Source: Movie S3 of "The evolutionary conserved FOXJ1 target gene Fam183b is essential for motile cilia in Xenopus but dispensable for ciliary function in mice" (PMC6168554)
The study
The authors examine Fam183b (called fam183a in frogs), a gene of unknown function picked up in screens for targets of FOXJ1, a transcription factor needed for motile cilia. They study its expression and the effects of its loss in Xenopus laevis embryos and in mice.

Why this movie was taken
It is one of three high-speed films of multiciliated cells in the epidermis of stage 33 Xenopus embryos: one wild type and two injected with a morpholino against fam183a. This one is a morphant, injected on one side into the epidermal lineage at the 4-cell stage. Which morpholino was used is unsure: the file caption says translation-blocking (TBMO), the supplementary legend says splice-blocking (SBMO). Single greyscale panel; no fluorescent marker is mentioned. Recorded at 600 frames per second and played at 0.05x real time; some frames of the file are repeats. No clock or scale bar is given.

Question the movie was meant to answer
What do the cilia of epidermal multiciliated cells look like, and how, if at all, do they move, in an embryo injected with a fam183a morpholino?

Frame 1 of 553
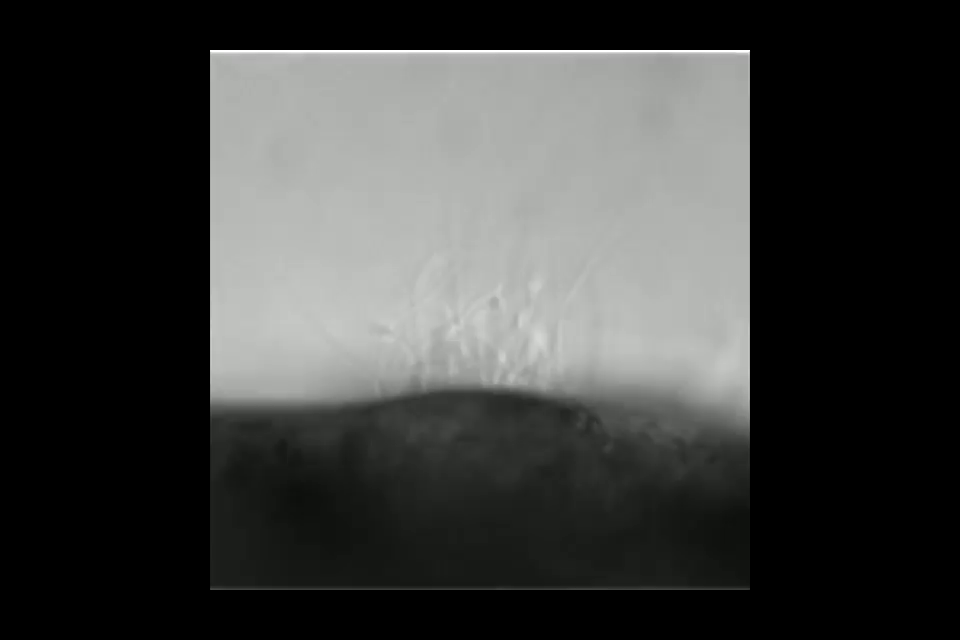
This is a multiciliated cell in the tadpole epidermis, seen in profile: its apical surface bulges gently into the medium and carries a tuft of motile cilia, visible only because they refract transmitted light. In normal Xenopus skin, each such cell grows a hundred or more cilia from basal bodies docked in an apical actin network. Each 9+2 axoneme bends when dynein arms slide neighbouring doublet microtubules, and aligned basal bodies make the cilia sweep the same way, driving fluid from head to tail over the embryo. FOXJ1 switches on many of the genes that build this machinery. Here fam183a, a possible FOXJ1 target, has been knocked down, to ask whether cilia still form, beat and coordinate without it.

In this morphant, the cell has clearly built cilia, so knockdown has not abolished ciliogenesis here. The shafts point in various directions: some stand nearly upright, some curve or seem to cross, and at the tuft's edge one long cilium is kinked, its base upright and its upper part leaning outward, unless two cilia overlap there. That could mean poor alignment or stiffness, but beating cilia caught at different phases, or overlapping in depth, would look similar. A single frame cannot show whether they move, and knockdown in this particular cell is assumed, since no tracer is visible.

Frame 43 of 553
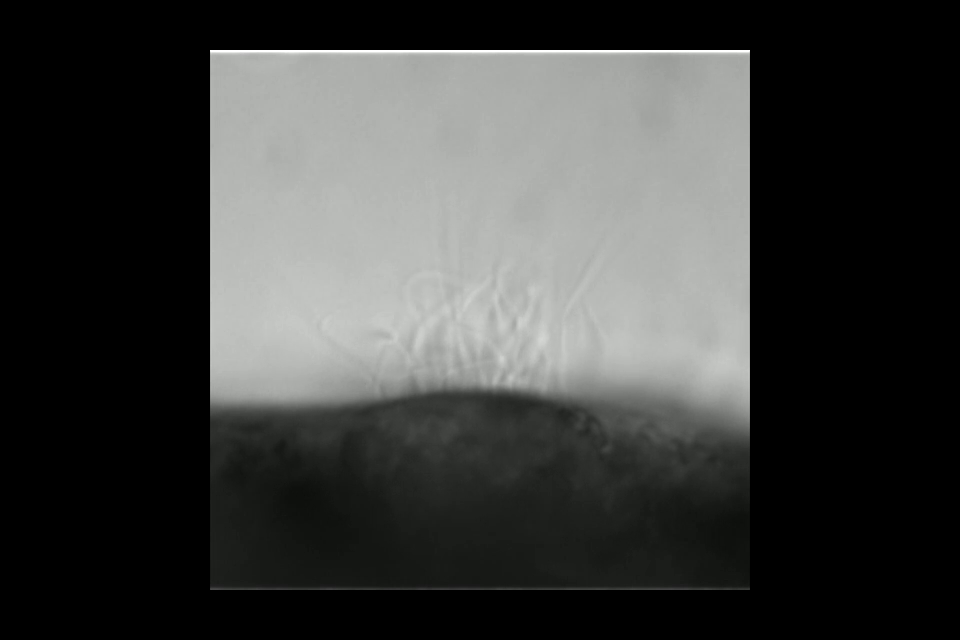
At least some of this cell's cilia are motile. On one flank of the tuft, slender shafts first extend as long, nearly straight slanting lines. Then, within about 10 frames (roughly 17 ms at 600 frames per second), one hoop curls away from the tuft while another rises and rolls inward over it. Bending this fast probably reflects dynein-driven doublet sliding, although drag from neighbouring cilia could contribute. In the centre, the distal part of one cilium is hooked at the start, straightens, hooks again near frame 25 and straightens once more, while its lower shaft moves much less.

Movement is uneven across the tuft. The kinked, outward-leaning cilium at the opposite edge nearly keeps its posture. Beside it, a curved shaft is visible, fades and returns, which could be a beat cycle or movement through focus.

The tuft does not sweep as one, whereas the wild-type cell filmed for the same study bends its cilia together about 18 times a second. That suggests poor coordination or partial stiffness, but needs more cycles to judge. The sharper shafts partly reflect less compression, not new cilia.

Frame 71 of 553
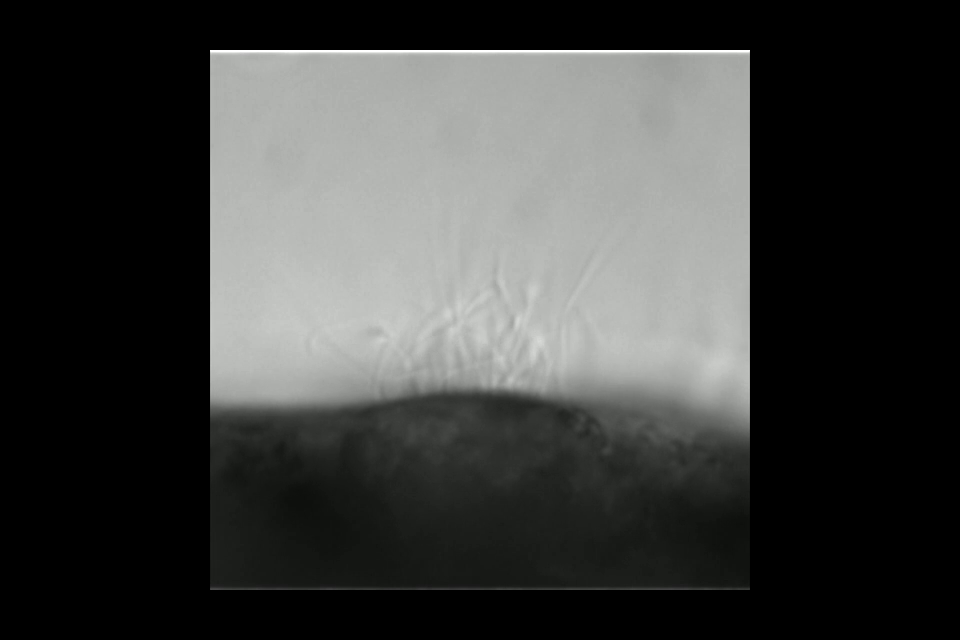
The mobile cilia keep bending, but mostly in their own time, while much of the tuft holds its shape. The hoop on one flank shifts toward the tuft's centre and unrolls. A slanting shaft then appears on that flank and flattens toward the cell surface, while farther out a cilium folds into a hook again, about 29 frames (48 ms) after its last. These may be phases of one stroke, but I cannot trace a single cilium throughout.

In the centre, the same distal segment curls, straightens and stands up again, while its lower part and neighbouring shafts move little. Dynein may be driving bends that fail to engage the whole axoneme, although drag from neighbours could also flex a passive tip.

At the opposite edge, the kinked cilium nearly keeps its angle while its curved neighbour fades and returns again, about 28 frames after the previous time. That repetition favours beating over focus drift. The interval is about 47 ms, most of one beat in the wild-type cell filmed for this study (about 56 ms), so the near-stationary shafts seem impaired, whether from knockdown or tangling.

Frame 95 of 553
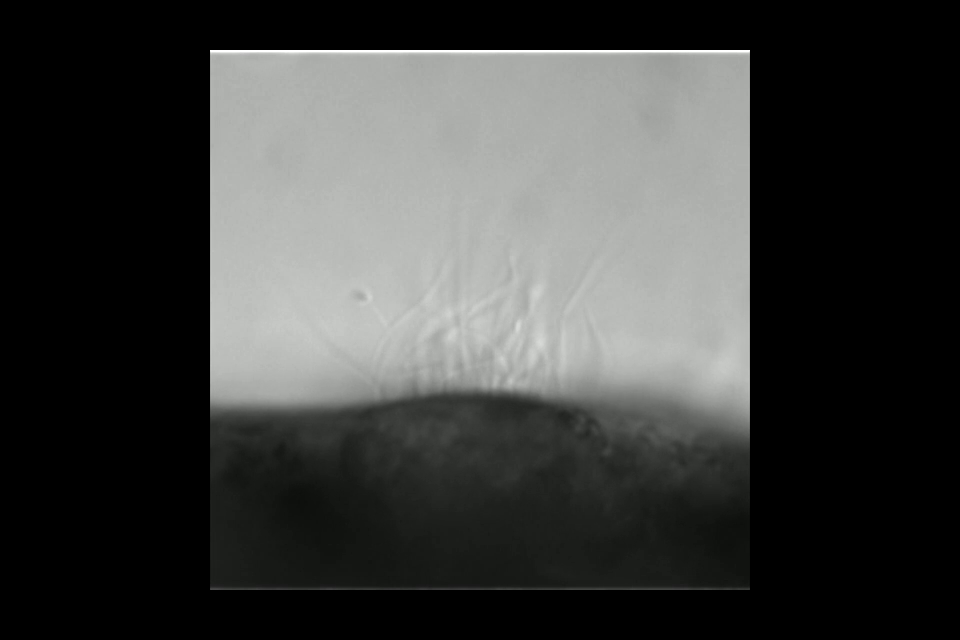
The cell's motile cilia go through another round of bending while the rest of the tuft stays nearly in place, so the mixed behaviour persists. On the active flank, the outer hooked cilium opens into a straight slanting shaft, and a long S-shaped cilium comes into view, arching up over the tuft. A small dark knob there rises away from the surface, later with a thin shaft leading to it. It is probably a ciliary tip bent toward the viewer, though attached material is possible.

In the centre, the same distal segment leans, curls into a small hook and rises again, while its lower shaft barely moves. Repetition at the same place makes a rhythmic drive more likely than a chance collision, but does not show whether its own dynein or a neighbour bends it.

At the opposite edge, the curved cilium vanishes, returns and shifts outward beside its fixed, bent neighbour. Active and nearly immobile cilia standing side by side argue against a uniform loss of motility, though uneven knockdown cannot explain differences within one cell.

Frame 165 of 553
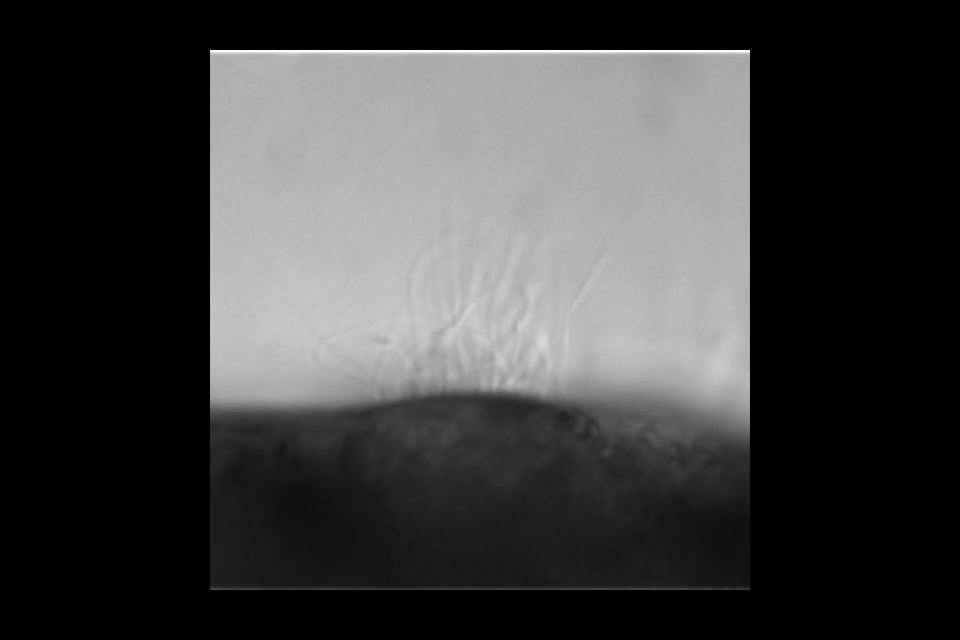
The tuft's moving cilia do not share one rhythm. The central distal segment hooks and stands about every 23 frames, or 38 ms, which is roughly 26 Hz if each hook is one cycle. The wild-type cell filmed for this study beats at about 18 Hz, so slow motor cycling does not explain the poor motion here. On the active flank, the outer hoop sweeps away from the tuft only twice, about 49 frames (82 ms) apart, the second time in the current frame. Over the tuft, another hoop rolls inward near frames 121 and 149, and a tall, blurred arch rises and stays up to the end. The axonemal oscillator therefore works in several cilia, each at its own pace.

The dark knob drops from well above the surface to near its old place, as the first outer hoop fires, then stays almost put for over half of the interval while nearby shafts continue moving. If it is a ciliary tip, that cilium has paused or become caught. The kinked edge cilium nearly keeps its angle as its curved neighbour comes and goes every 24 to 33 frames, so activity remains patchy, leaving local tangling a live alternative to a dynein defect.

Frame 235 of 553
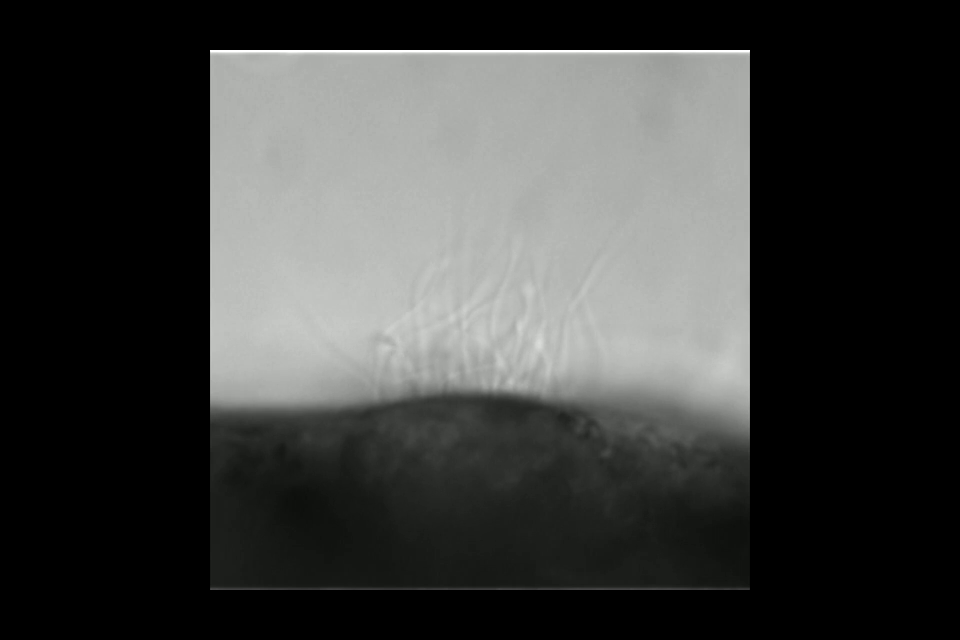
The moving cilia go on beating in place, each at its own rate. The central distal segment hooks and straightens every 23 frames or so (38 ms, about 26 Hz), as before. The outer hoop on the active flank opens into a straight, outward-slanting shaft, re-forms about 49 frames later and opens again. Just after that second outer hoop, near frame 218, another hoop rises beside the dark knob and moves inward over the tuft within about 10 frames. A curl that travels in this way fits a dynein-driven bend spreading along the shaft better than passive jostling, and the two flank cilia may be firing in sequence, by timing or by contact.

The dark knob stays put throughout, while a slender shaft beside it slants upward, arches over the tuft and slants again. If the knob is the bent tip of a cilium, that cilium is idle or held for this whole interval, about 117 ms, which is longer than two beats of the wild-type cell. The edge cilium keeps its kink while its neighbour completes a cycle every 25 to 28 frames, so here motors evidently work, while sweep and coordination look limited.

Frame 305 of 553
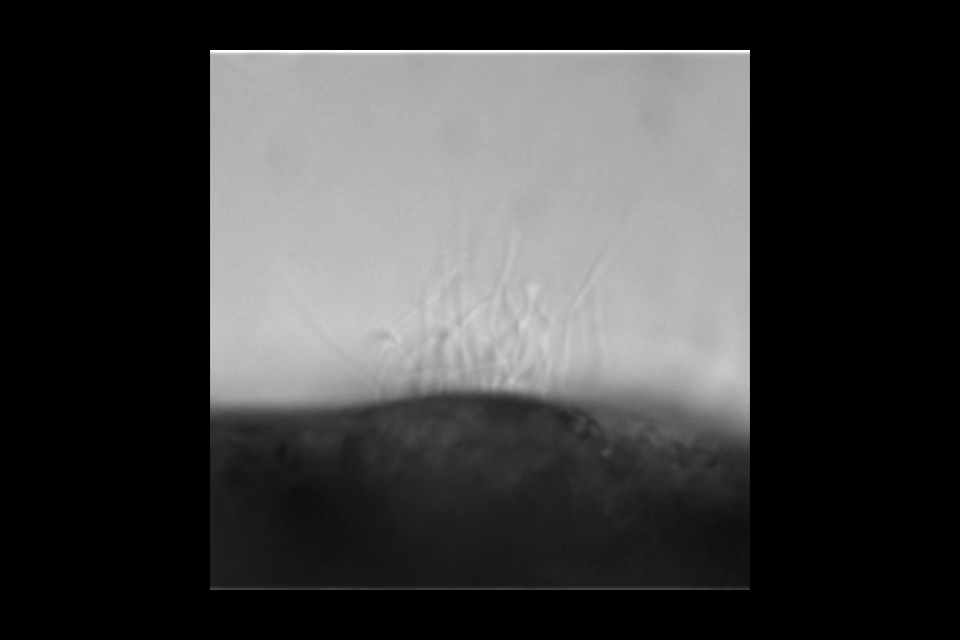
The central cilium keeps a regular oscillation going through a partly stuck tuft. Its distal segment stands, hooks and stands again three times in 70 frames (about 117 ms), while its lower shaft shifts less. The spot at each bend rises smoothly toward the tip, so the bend itself seems to travel distally. The limit seems to be how far bending engages the lower shaft, or drag from neighbours, and not slow motor cycling.

The active flank is less regular. A hoop rolls inward over the tuft twice, near frames 247 and 299, and between them a shaft flattens outward past the still knob as the outer hoop re-forms near frame 274. That is about 60 frames after its previous sweep, compared with about 49 before, so this cilium has no fixed period.

The kinked edge cilium and a blunt-tipped central shaft keep their shape but rock by a few degrees, roughly in step, about every 27 frames. Moving together without bending suggests stiff shafts shaken by fluid or neighbours, although weak activity of their own is possible. A faint outward-leaning cilium beyond the active flank stays almost still between outer sweeps.

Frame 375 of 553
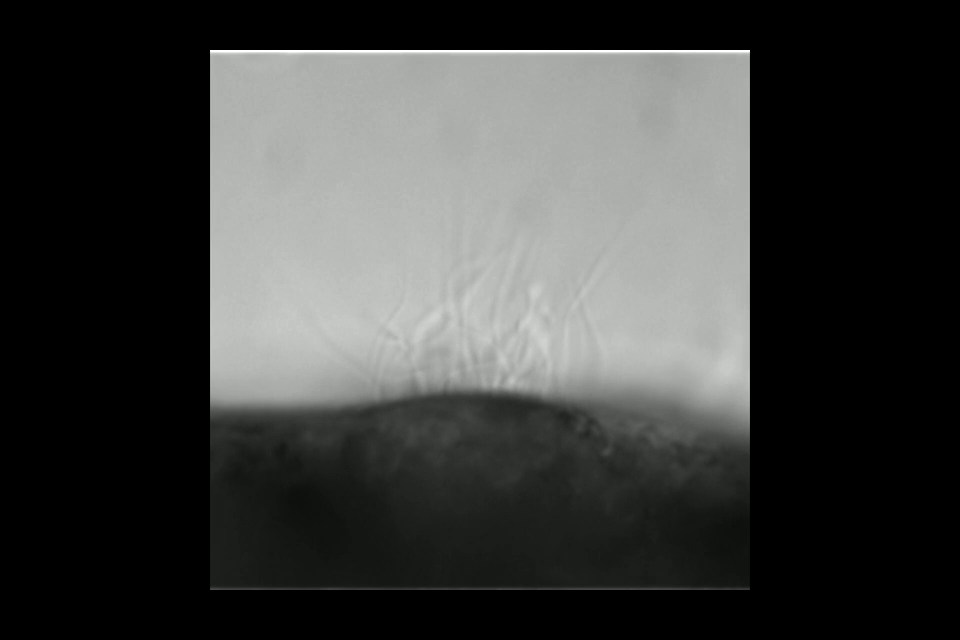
The active flank shows that a stalled cilium can move again. The dark knob, nearly still through the last two intervals, lifts away from the cell surface near frame 325 with a thin shaft trailing beneath it, travels upward and outward, and is back near its old position by about frame 370. The excursion takes about 45 frames, roughly 75 ms, and closely repeats the one around frames 77 to 121, with a tall shaft leaning inward beside the knob both times. A knob on its own moving stalk is most likely the bent tip of a cilium, or material stuck to one, that moves in bouts. Intermittent dynein activity could explain that, as could temporary entanglement or a pull from a neighbour.

Around it, a tall arch stands over the tuft and lowers, and the outer hoop sweeps twice, only about 33 frames apart, the second time as the knob returns. A hoop then rolls inward over the tuft. The central distal segment keeps hooking and standing about every 23 frames, so its oscillator remains regular. The blunt-tipped and kinked edge cilia only rock, while the edge cilium's curved neighbour keeps swinging. Motility here is patchy in time as well as in space.

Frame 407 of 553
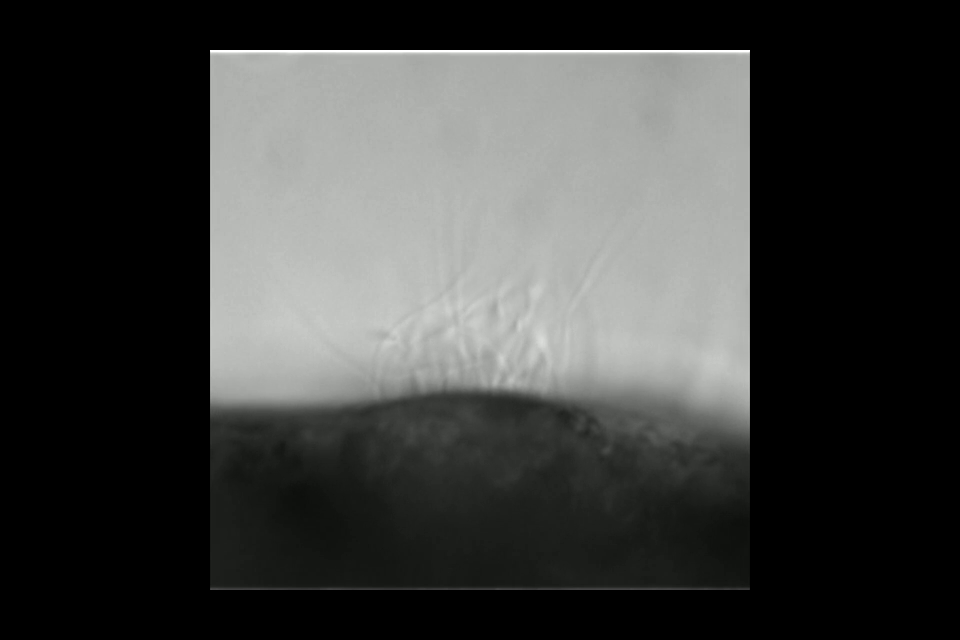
The formerly active flank has largely stalled while the centre keeps beating, so activity here shifts between neighbours over tens of milliseconds. A long cilium on that flank swings from nearly upright to lean inward over the tuft, then keeps almost that posture for the last 20 or so frames (at most about 35 ms, nearly a full beat of the central cilium). The dark knob again sits still beside its bend, pointing outward as a short stub. It may be another cilium's tip hooked across this shaft, which could hold both in place, although a pause in dynein-driven sliding would look the same.

The central distal segment stands, hooks, stands and hooks again on its 23-frame rhythm, so its oscillator is unaffected by the stall nearby. The bent edge cilium stays fixed as its curved neighbour swings and fades. Without a shared sweep, this tuft probably moves fluid poorly, but no flow is measured here.

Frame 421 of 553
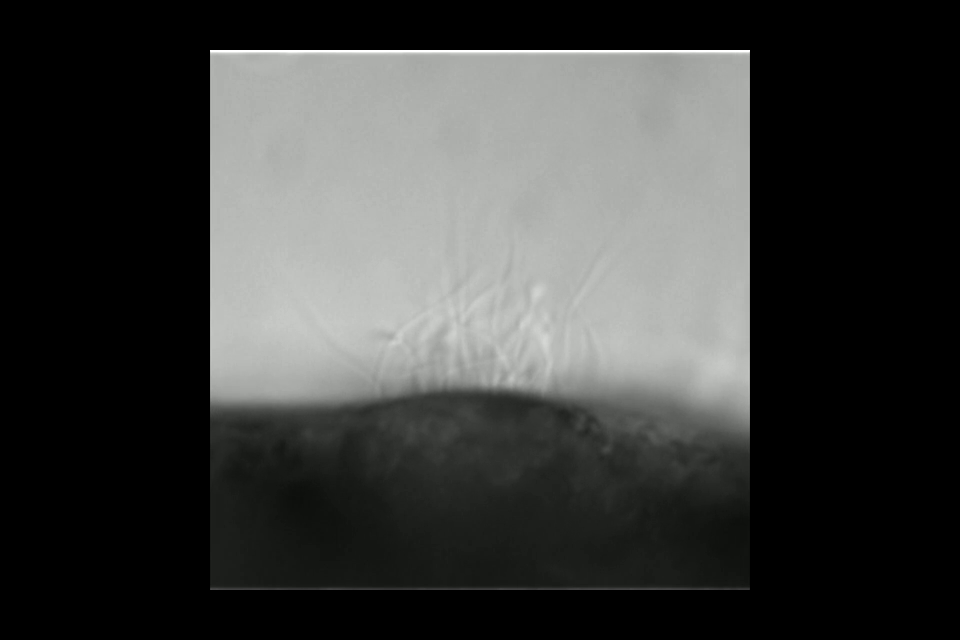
The central cilium unrolls its hook in one smooth movement, consistent with an active axonemal bend straightening rather than a tip being knocked about. The dark spot at its hook rises steadily for about 10 frames, then the distal segment stands upright as a thin shaft, while the lower shaft shifts little. No second hook forms in these 14 frames (at most about 23 ms), so this close tracking confirms roughly one cycle per 23 frames and makes a hidden faster beat very unlikely. It does not show whether the drive lies in that segment or lower in the shaft.

The inward-leaning cilium on the stalled flank and its dark knob stay put, extending the stall to about 34 frames, longer than a full central beat. A brief pause between strokes is therefore less likely than a dynein arrest or a mechanical catch. The bent edge cilium also holds still, while its curved neighbour comes into view bowing outward.

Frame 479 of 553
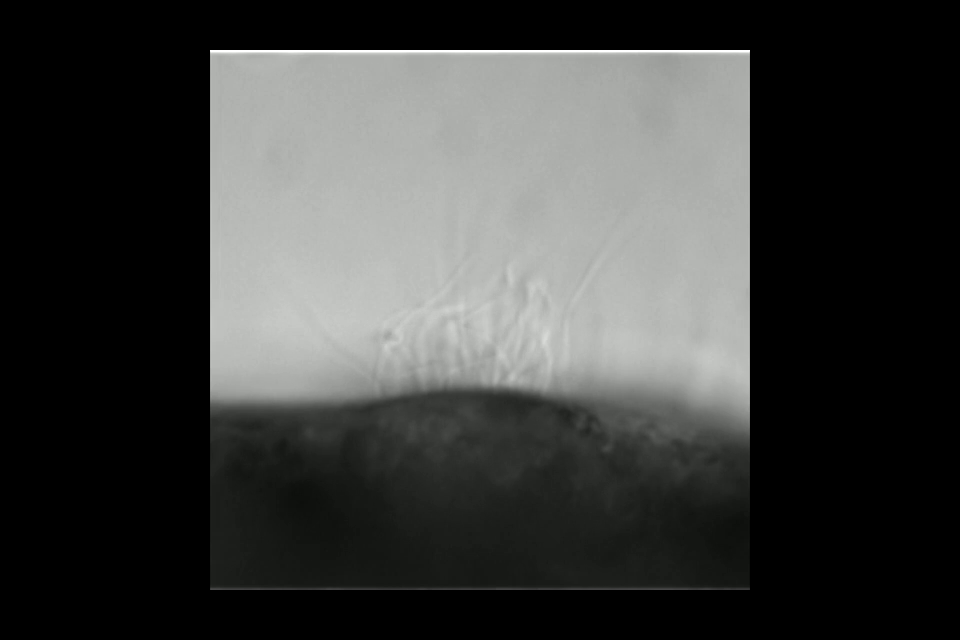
The stalled flank restarts, and two cilia fire almost together. The inward lean holds until about frame 434. The outer hoop then sweeps away from the tuft, its first stroke in about 80 frames (roughly 135 ms), and within a few frames another hoop rises beside the dark knob and rolls inward over the tuft by about frame 452. A tall thin shaft next swings in from nearly upright, takes up the inward lean again and sinks lower by the end. The arrest was therefore reversible. Near-simultaneous restart after a joint silence suggests that the cilia are linked, perhaps by contact or by the flow each makes, although a change inside the cell acting on both is possible. Throughout, the knob hardly moves, so it is not what these two bends carry with them.

The central distal segment hooks at about frames 436, 457 and 477, keeping close to its 23-frame rhythm through the stall and the restart. The kinked edge cilium keeps its kink as its curved neighbour disappears and returns about every 34 frames, slower than the 27 or so in the first half of the movie. Motors work here, but patchily.

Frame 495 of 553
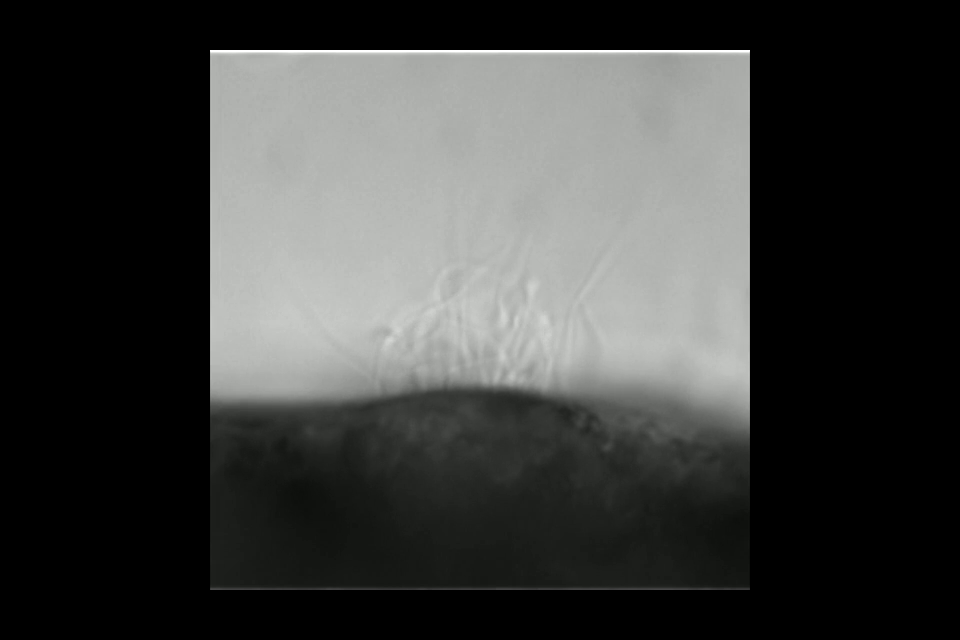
A cilium on the once-stalled flank sends another bend along its shaft, and its path is clear enough here to follow. Within about 5 frames a hoop arches up beside the dark knob. It then travels inward over the tuft, tightening into a small loop by the current frame, about 27 ms after the start. This is the same route taken by the earlier inward-rolling hoops, about 42 frames after the last one. A curl that migrates and tightens along a repeated path fits active bend propagation toward the tip better than passive drag, though out-of-plane movement could exaggerate the tightening.

The inward-leaning shaft holds its line beneath the hoop and the knob barely shifts, so at least two cilia lie on this flank beside the one that makes the outer hoop, which stays silent.

The central distal segment stands up within a few frames, then leans. The bent edge cilium keeps its angle, while its curved neighbour bows outward and appears to meet it at the kink. They may be touching there, or only crossing in depth.

